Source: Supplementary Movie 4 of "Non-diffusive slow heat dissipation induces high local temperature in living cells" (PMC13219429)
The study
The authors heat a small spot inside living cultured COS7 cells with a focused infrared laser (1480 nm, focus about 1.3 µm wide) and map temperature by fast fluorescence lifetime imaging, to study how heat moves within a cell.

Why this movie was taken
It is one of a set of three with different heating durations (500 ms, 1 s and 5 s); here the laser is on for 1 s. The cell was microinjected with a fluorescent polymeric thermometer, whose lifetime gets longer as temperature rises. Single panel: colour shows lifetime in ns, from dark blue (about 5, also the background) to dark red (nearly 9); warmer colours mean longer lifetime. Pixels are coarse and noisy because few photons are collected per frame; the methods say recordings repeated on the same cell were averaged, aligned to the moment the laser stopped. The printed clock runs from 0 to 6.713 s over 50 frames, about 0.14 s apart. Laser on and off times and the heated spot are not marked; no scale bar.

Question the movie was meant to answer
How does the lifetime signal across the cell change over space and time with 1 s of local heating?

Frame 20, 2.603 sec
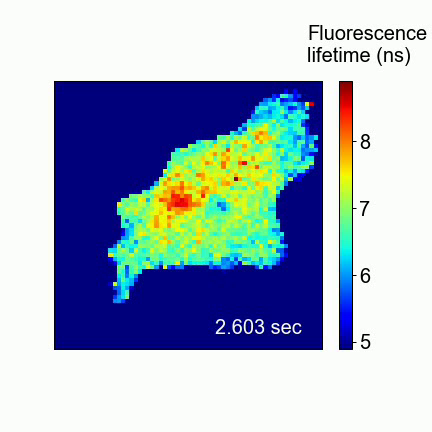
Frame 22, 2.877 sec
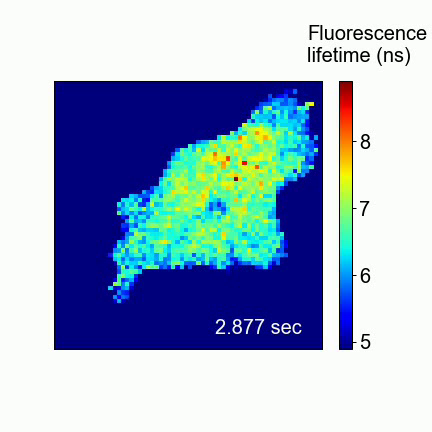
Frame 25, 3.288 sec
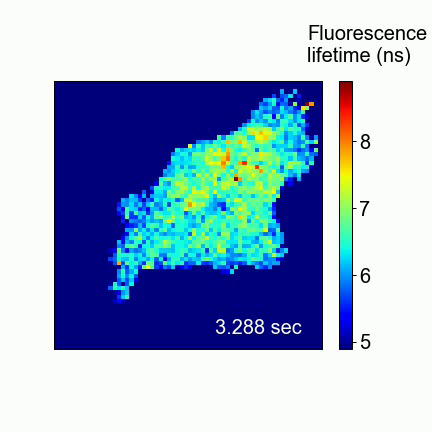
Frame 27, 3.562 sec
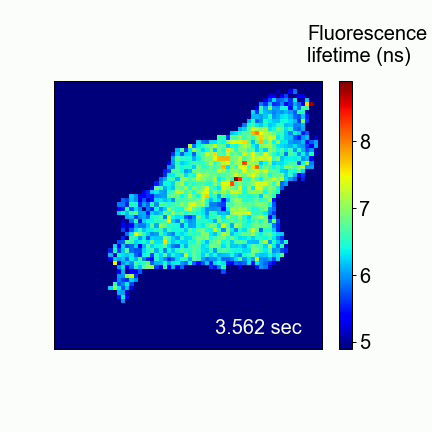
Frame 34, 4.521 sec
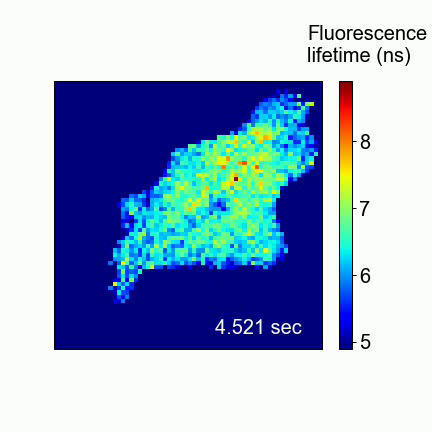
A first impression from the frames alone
A cell-wide excess in thermometer lifetime outlives the hot spot by about 1 s and is weakest, relative to its rise, at the focus. Seen: the compact peak is gone by 2.877 s, but the body stays slightly above its pre-laser level. The notes measured about 0.2 ns then, 0.11 ns at 3.014 s, 0.07 ns at 3.288 s, 0.05 ns at 3.562 s, and noise by about 3.97 s. The focus kept less than a fifth of its rise, and far cytoplasm kept about half. Known: in water, heat crosses tens of micrometres in milliseconds to tens of milliseconds, so conduction within the cell alone should not leave a tail this long. Inference: there are at least two relaxation processes, and the slow one is spatially broad. Candidates are slow heat release by the cytoplasm, warmed medium and glass, or slow rehydration of the polymer. A polymer lag that scaled with local warming would be largest at the focus, so the flat profile favours a broad thermal reservoir or a nonlinear polymer response over a simple polymer lag.

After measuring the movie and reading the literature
Leftover warmth is even across the cell
After 0.5-1 s of laser heating at a point in a cell, the faint warmth that lasts about a second was about equally strong near and far from the heated point in three of three cells, as heat stored in the surrounding water would give, but after 5 s of heating in a fourth cell it was stronger near the spot; the cause itself was not tested.

What is not tested comes first: the cause. No movie shows the thermometer in cell-free medium in the same dish, and I could not run a full model with glass.

What is seen: a focused infrared beam warms a spot in a COS7 cell for one second. The first reader noticed that a faint excess outlives the spot across the whole cell and is, relative to the heating, weakest at the focus. Decoding the colours confirms it. The excess lasts from frame 22 to about frame 29, against noise of 0.006 ns. Frame 22 mixes heated and unheated scanning and the authors exclude it. In frames 23-25 the residual is about 0.1 ns everywhere while the rise falls from 1.49 to 0.26 ns. In 3 of 4 whole-cell movies, all with 0.5-1 s heating, the residual does not follow local rise and proportionality is excluded. The fourth, heated for 5 s, goes the other way: its slope is 0.21 and proportionality is not excluded. The zoomed Movie 6 also keeps an excess at the focus.

The paper makes the slow tail its main claim and attributes it to non-diffusive release by cell molecules. I found no residual against distance. Its conduction calculation starts from a 0.65 um sphere in unheated surroundings and is over in a millisecond. But the beam also warms water above the focus. Heat from that column spreads hundreds of micrometres in a second, so it should leave an even excess that lasts longer after longer heating. A simple unfitted model gives early tails of 0.057, 0.076 and 0.116 of the focal rise for 0.5, 1 and 5 s; the movies give 0.070, 0.081-0.085 and 0.144. Heating outside the cell leaves a larger fraction, and decay does not depend on power, as this reading expects. Known work on heated water microchambers shows that chamber height and surroundings set how long heat lingers (PMC10959403). Cells sat in 2 mL of medium but liposomes in sealed 50 um wells, so that control may differ in geometry too.

Against this: absolute model temperatures are 3-5 times too low and its 1 s profile is too shallow. Membrane vesicles decay faster than cytoplasm, and the nucleus slower. A local component that grows with heating time may exist beside the broad one.

The claim is therefore narrow: after 0.5-1 s of heating, in three cells, the leftover signal does not mark where the heat was put. Heat in the surroundings is the likeliest reason, not a proven one.

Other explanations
1) Local slow release by cell molecules as the main cause (the paper's account): about 20%. For: Movie 5 is compatible with a proportional residual, Movie 6 focal excess, vesicle, nucleus and actinomycin comparisons. Against: proportional rejected in 3 of 3 movies at 0.5-1 s; outside heating gives a larger kept fraction. Caveat: released heat would be smoothed by conduction, so flatness excludes local storage with local readout, not all release.
2) Mixture: conduction reservoir plus a local part that grows with heating time. Compatible with all 4 whole-cell movies; included partly in the lead, and may be the true state.
3) Polymer lag as main cause: under 5%. Against: Rhodamine B and Cy3 give the same tail (text), flat profile at 0.5-1 s. The paper drops its first two points for polymer relaxation, so early clean frames may contain some.
4) Nonlinear lifetime response: under 5%; flat after calibration.
5) Raster or shutter timing: explains frame 22 only.
6) Bleaching, drift, display: excluded by baseline recovery.
7) Convection, oil or objective warming: not separable from the reservoir.

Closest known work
Nearest opened besides the source: PMC10959403 (Vasista et al., Sci Adv 2024; passages read). Same principle: in laser-heated water microchambers, heat accumulation lengthens the time to steady state and is set by chamber height and the conductivity of the surroundings, and the time depends on distance from the source. Differs: gold nanorods and refractive-index thermometry, not a 1480 nm beam, not a polymer thermometer, not this tail.
PMC13219429 (source, opened): same tail and movies; no distance-resolved whole-cell residual; attributes the tail to non-diffusive release.
Not opened (abstract openings only): PMC6659641 (two-timescale decay of chemical heat in Aplysia neurons), PMC11609584 (review of heating methods), PMC4369098 (conduction model of infrared heating in cochlea).
Left as new: that in 3 of 4 whole-cell movies of this paper the residual does not follow local heating, and that its size relative to focal rise is close to a plain conduction model. Six searches of titles and abstracts found no reanalysis.

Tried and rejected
Against my reading: Movie 5 block slope 0.210 [0.127, 0.340], proportional 0.292 not excluded; its bin fit also rejects flat (chi-square 55) though proportional is worse (131). Focal excess in Movie 6. Faster vesicle decay. Absolute model temperatures 3-5 times low and 1 s profile too shallow. Model tail 7-28% below the measurement in the first clean frames of all four movies, before the half-frame shift.
My earlier statement that Movie 5 is 'mostly flat' is withdrawn.
Liposome tail from Movie 1: baseline shifts about 1.3% (about 0.6 degrees), untestable.
Predicting 1 s and 0.5 s decays from the 5 s rise: too slow (0.459 against 0.407 and 0.388; 0.348-0.384 against 0.288), different cells.
Energy argument (36 uW needed, 5-9 uW absorbed in the cell): dropped, because the amplitude gap makes it indecisive.
Single-frame bins are noisy: the far/near residual ratio in Movie 4 is 0.87, 1.84 and 0.74 in three windows.

